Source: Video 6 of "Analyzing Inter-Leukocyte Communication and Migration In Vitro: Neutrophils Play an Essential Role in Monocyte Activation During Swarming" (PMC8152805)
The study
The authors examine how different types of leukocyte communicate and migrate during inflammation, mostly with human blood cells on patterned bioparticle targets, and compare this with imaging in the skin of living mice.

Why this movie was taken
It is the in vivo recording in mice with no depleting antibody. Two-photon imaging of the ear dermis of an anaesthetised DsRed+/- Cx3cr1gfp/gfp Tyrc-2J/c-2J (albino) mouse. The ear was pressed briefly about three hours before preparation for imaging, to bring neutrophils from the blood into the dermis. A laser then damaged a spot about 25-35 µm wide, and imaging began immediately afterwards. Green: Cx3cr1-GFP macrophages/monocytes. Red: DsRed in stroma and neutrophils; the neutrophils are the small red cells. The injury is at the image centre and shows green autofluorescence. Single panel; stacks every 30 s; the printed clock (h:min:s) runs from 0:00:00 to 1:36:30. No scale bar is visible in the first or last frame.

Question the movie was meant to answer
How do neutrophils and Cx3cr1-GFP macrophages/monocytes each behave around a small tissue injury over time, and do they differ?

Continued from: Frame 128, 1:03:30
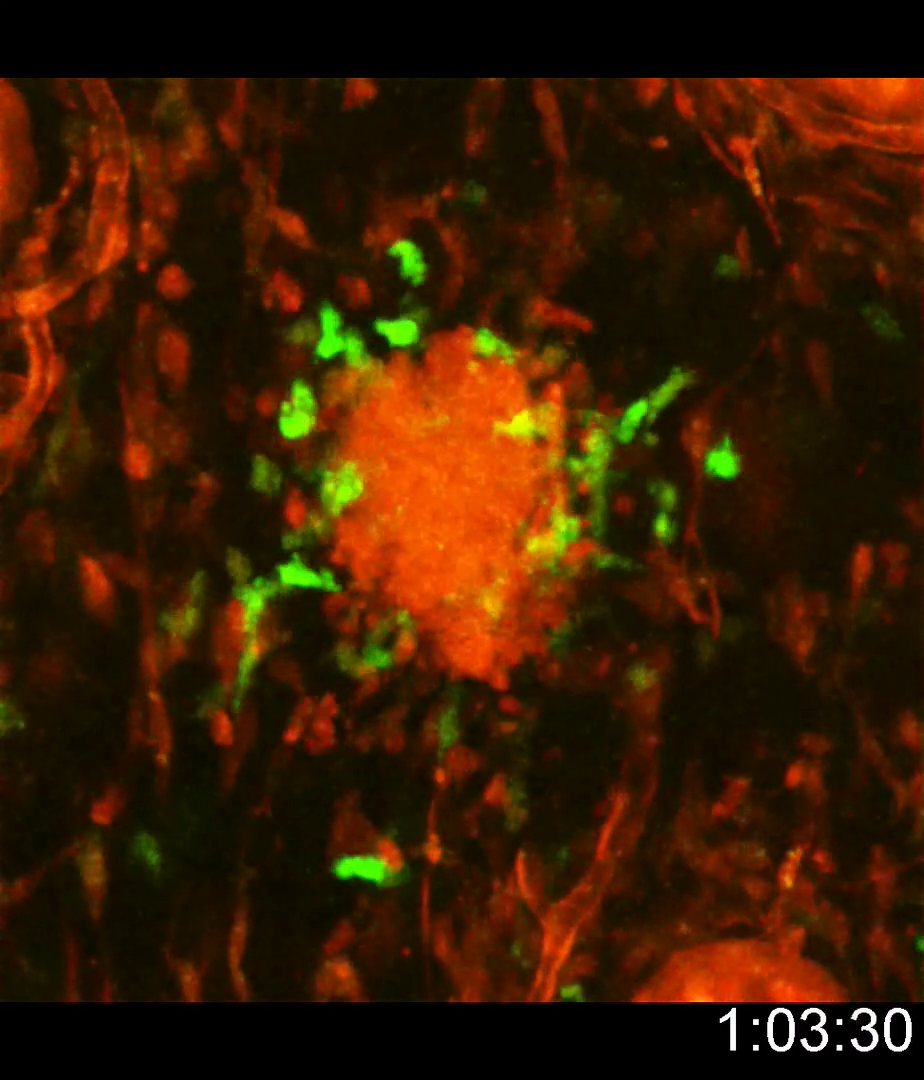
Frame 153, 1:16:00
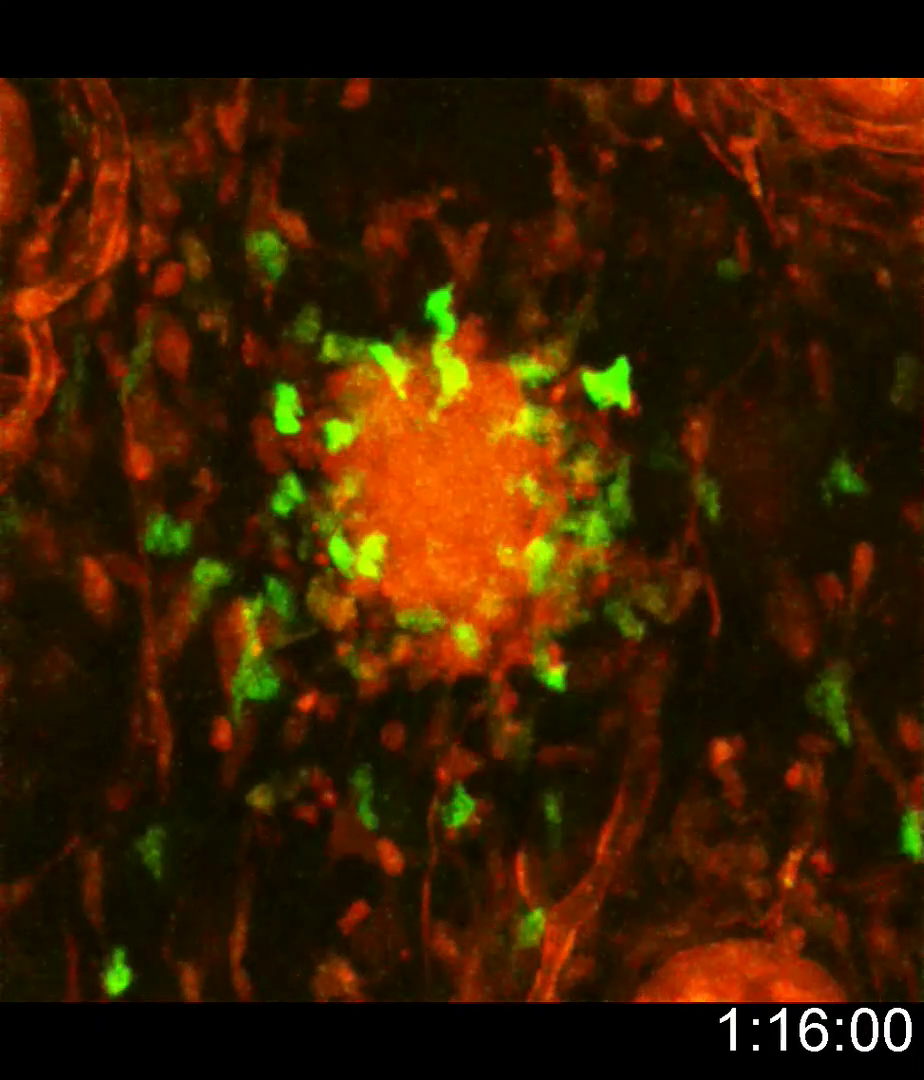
The Cx3cr1-GFP cells are now closing round the swarm and pressing into its margin, so less of the neutrophil mass is free of them, although the mass itself keeps about the same size. Only its lower tip retreats: it frays into separate neutrophils mixed with GFP cells, and no inward stream replaces them. Dispersal, death or clearance could each thin this region, and no engulfment can be seen. Elsewhere the neutrophils remain packed beneath or between the GFP cells, so there is no sign that the swarm as a whole is being cleared.

From about 1:07:30, GFP cells at the upper edge overlap the mass, and by 1:16:00 two taper into it. A pair overlaps the lower left, and others line the underside. This suggests shallow infiltration, though cells lying over the mass would look the same, and the centre stays largely free of GFP.

Recruitment of GFP cells continues: one travels almost straight down from above to the upper edge between 1:07:30 and 1:16:00. The former leader's drift outward proved temporary; it returns by about 1:10 and climbs the right flank. Another below moves away, and more GFP cells dot the outer dermis, probably from other depths, beyond the field or blood. An attractant for GFP cells evidently outlasts the neutrophil rush.

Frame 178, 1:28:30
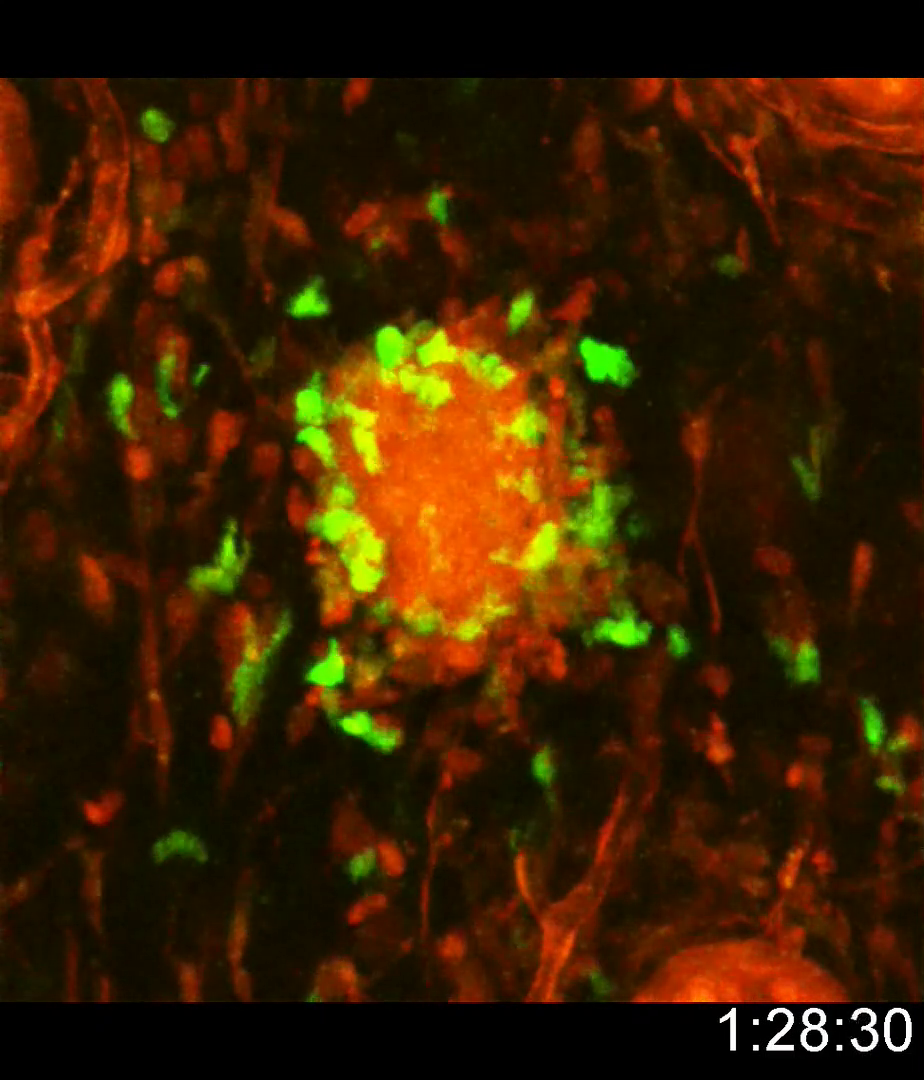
The Cx3cr1-GFP cells are turning their patchy cuff into a more continuous ring, set within or over the swarm's margin and enclosing a smaller GFP-free neutrophil core. At the top, the two tapered cells of 1:16:00 give way by 1:22 to a broader group reaching deeper into the mass. On the left, one cell climbs the flank and others press inward, so this margin is crowded with GFP cells by 1:26:30. Below, flattened GFP cells form a thin arc between the dense core and loose neutrophils outside it. That position strengthens the case for shallow infiltration, though overlying cells remain possible.

Not all commit: the former leader hovers outside the upper right, and another skirts the lower right while new cells gather at lower left. Adhesion to packed neutrophils or local chemokines could hold the ring in place. Neutrophils outside still do not stream in, consistent with screening by GFP cells or a faded cue. Faint specks in the lower core could be debris or fine processes, and engulfment remains unproven.

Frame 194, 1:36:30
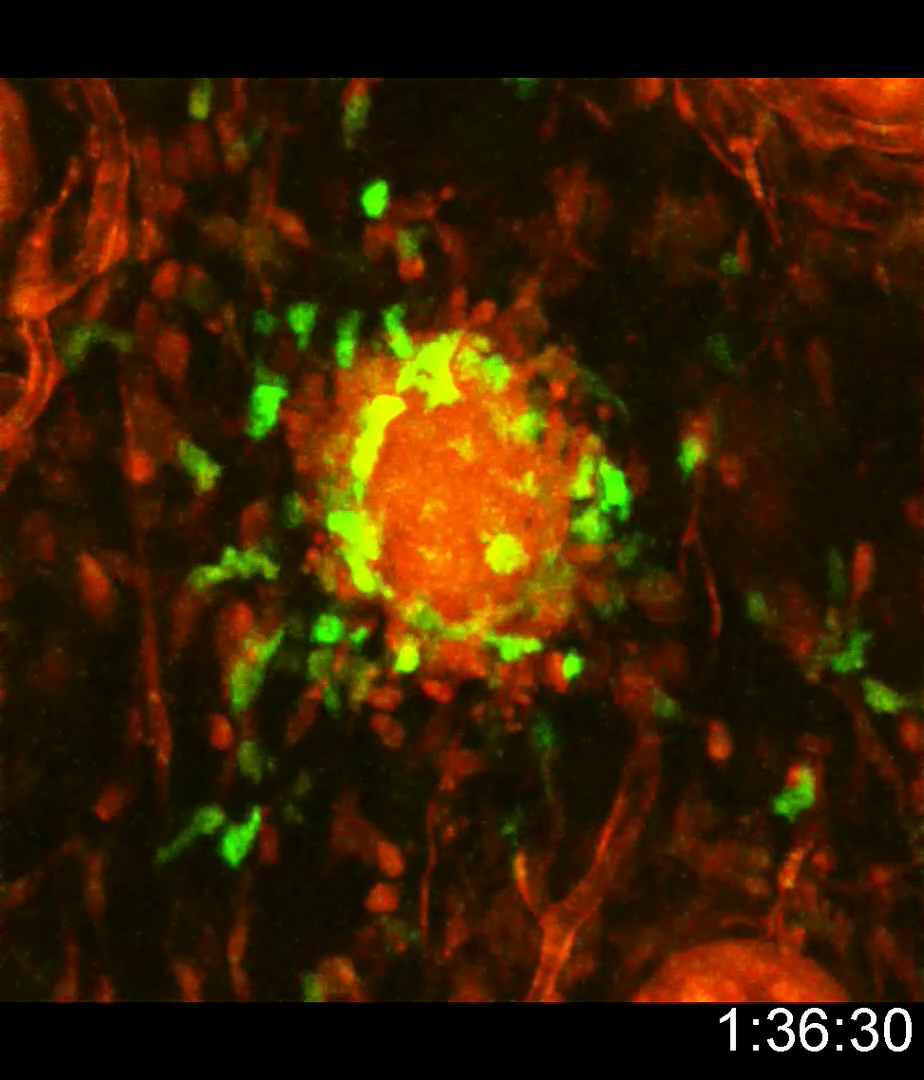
The Cx3cr1-GFP cells are joining into a tighter ring around the neutrophil core, and one now pushes inside it. On the upper left, separate cells spread along the core's edge and line up end to end, forming a nearly continuous curved band by 1:35. From the lower right margin, another stretches inward by 1:32:30, then rounds up over the core by 1:36:30; this is the best evidence yet of infiltration, though it could still lie above or below.

The former leader finally commits, sliding down the right flank and joining that margin by about 1:34. Others close in from below, one flattening under the core, while a cell on the upper left drifts outward, so the ring still exchanges members.

Loose neutrophils persist outside without streaming in, most noticeably on the upper left. Overall, neutrophils swarm within minutes and then stall, while GFP cells arrive late and assemble around them. Containment and later clearance are plausible roles, but neither blocking nor engulfment is demonstrated here.

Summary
A laser wound in the ear dermis drew two successive leukocyte responses. Neutrophils, scattered nearby at 0:00, entered the lesion by 3 to 4.5 min, streamed in from two sides by 9 min, and filled the damaged core by 17:30. By 21:30 they had piled into a thick mantle around it. The few-then-many pattern fits a known relay, in which neutrophils clustered on necrotic tissue make LTB4 and attract others (PMC7372224), but no mediator was imaged. The mass paused at about 22 to 25:30, grew again until about 40 min, and then nearly levelled off, reaching a plateau by about 51 min. It did not shrink afterwards: its overall size held to 1:36:30, while GFP cells came to overlap more of its margin and the visibly GFP-free core became smaller.

Cx3cr1-GFP macrophages/monocytes initially moved in mixed directions. They began converging between 21:30 and 29:30, gathered at the swarm's edge by 38:30, and formed a patchy cuff by 51 min. This cuff tightened into an incomplete ring from 1:16:00 to 1:36:30, with members still joining and leaving. At the end, one GFP cell overlapped the core. Containment and debris clearance are plausible roles, but neither was demonstrated.

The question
Yes, the two populations differ in timing, pattern and final position. Neutrophils converge within minutes and pack into the lesion (9:00 to 21:30), then largely stop accumulating between about 40 and 51 min. Cx3cr1-GFP cells converge later (29:30 to 38:30), less uniformly, and collect mostly around the neutrophil mass, forming the late ring (1:16:00 to 1:36:30).

The movie alone cannot show whether GFP cells follow the swarm or the damage. The companion recording in an anti-Gr1-treated mouse bears on this: no swarm forms around a similar-sized lesion, GFP cells keep wandering and occasionally pass close, but none accumulates or cloaks it within 74.5 min. GFP signal there covers at most about 1.5% of the surrounding zone, against nearly 20% here at 72 min. That favours recruitment by the swarm, though it is one recording per condition, and anti-Gr1 type antibodies can also deplete monocytes and macrophages (PMC4220669). Whether GFP cells end neutrophil recruitment remains open. In other work, monocyte shielding accompanies the end of swarm growth (PMC8648768), but here they gather while the swarm is already slowing, so cause is unresolved. Projection also leaves true infiltration uncertain.

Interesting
1. Loose neutrophils remain near the swarm after 1:03:30, moving little and not streaming in, while the outer dermis has been largely drained. They could be desensitised, screened by GFP cells, or left without a cue. GRK2-dependent arrest is described mainly for neutrophils within clusters, whereas peripheral cells keep exploring (PMC8648768), so it may not explain them. The observation is fairly secure, its cause unknown. A second nearby wound would test responsiveness; ablating GFP cells would test screening.

2. GFP cells settle at the margin and largely spare the core, even at 1:36:30. Dense packing may exclude them, or adhesion and attractant may peak at the edge. I am moderately confident of the pattern. Analysing individual optical planes would establish depth, and integrin blockade could test adhesion.

3. GFP cells respond unevenly: the bright leader arrives by 38:30, drifts away by 1:03:30, returns and joins the right margin by about 1:34, while some others barely move. This could reflect monocyte and resident-macrophage subsets, or fluctuating cues. Because both Cx3cr1 copies carry GFP, these cells lack functional CX3CR1 (PMC3578809), so the convergence does not need that receptor, although its speed or pattern might differ in normal mice. The variation is clear, but the identities are a guess. Tracking with a Ccr2 reporter, plus CCR2 blockade and Cx3cr1-GFP heterozygotes, would help.

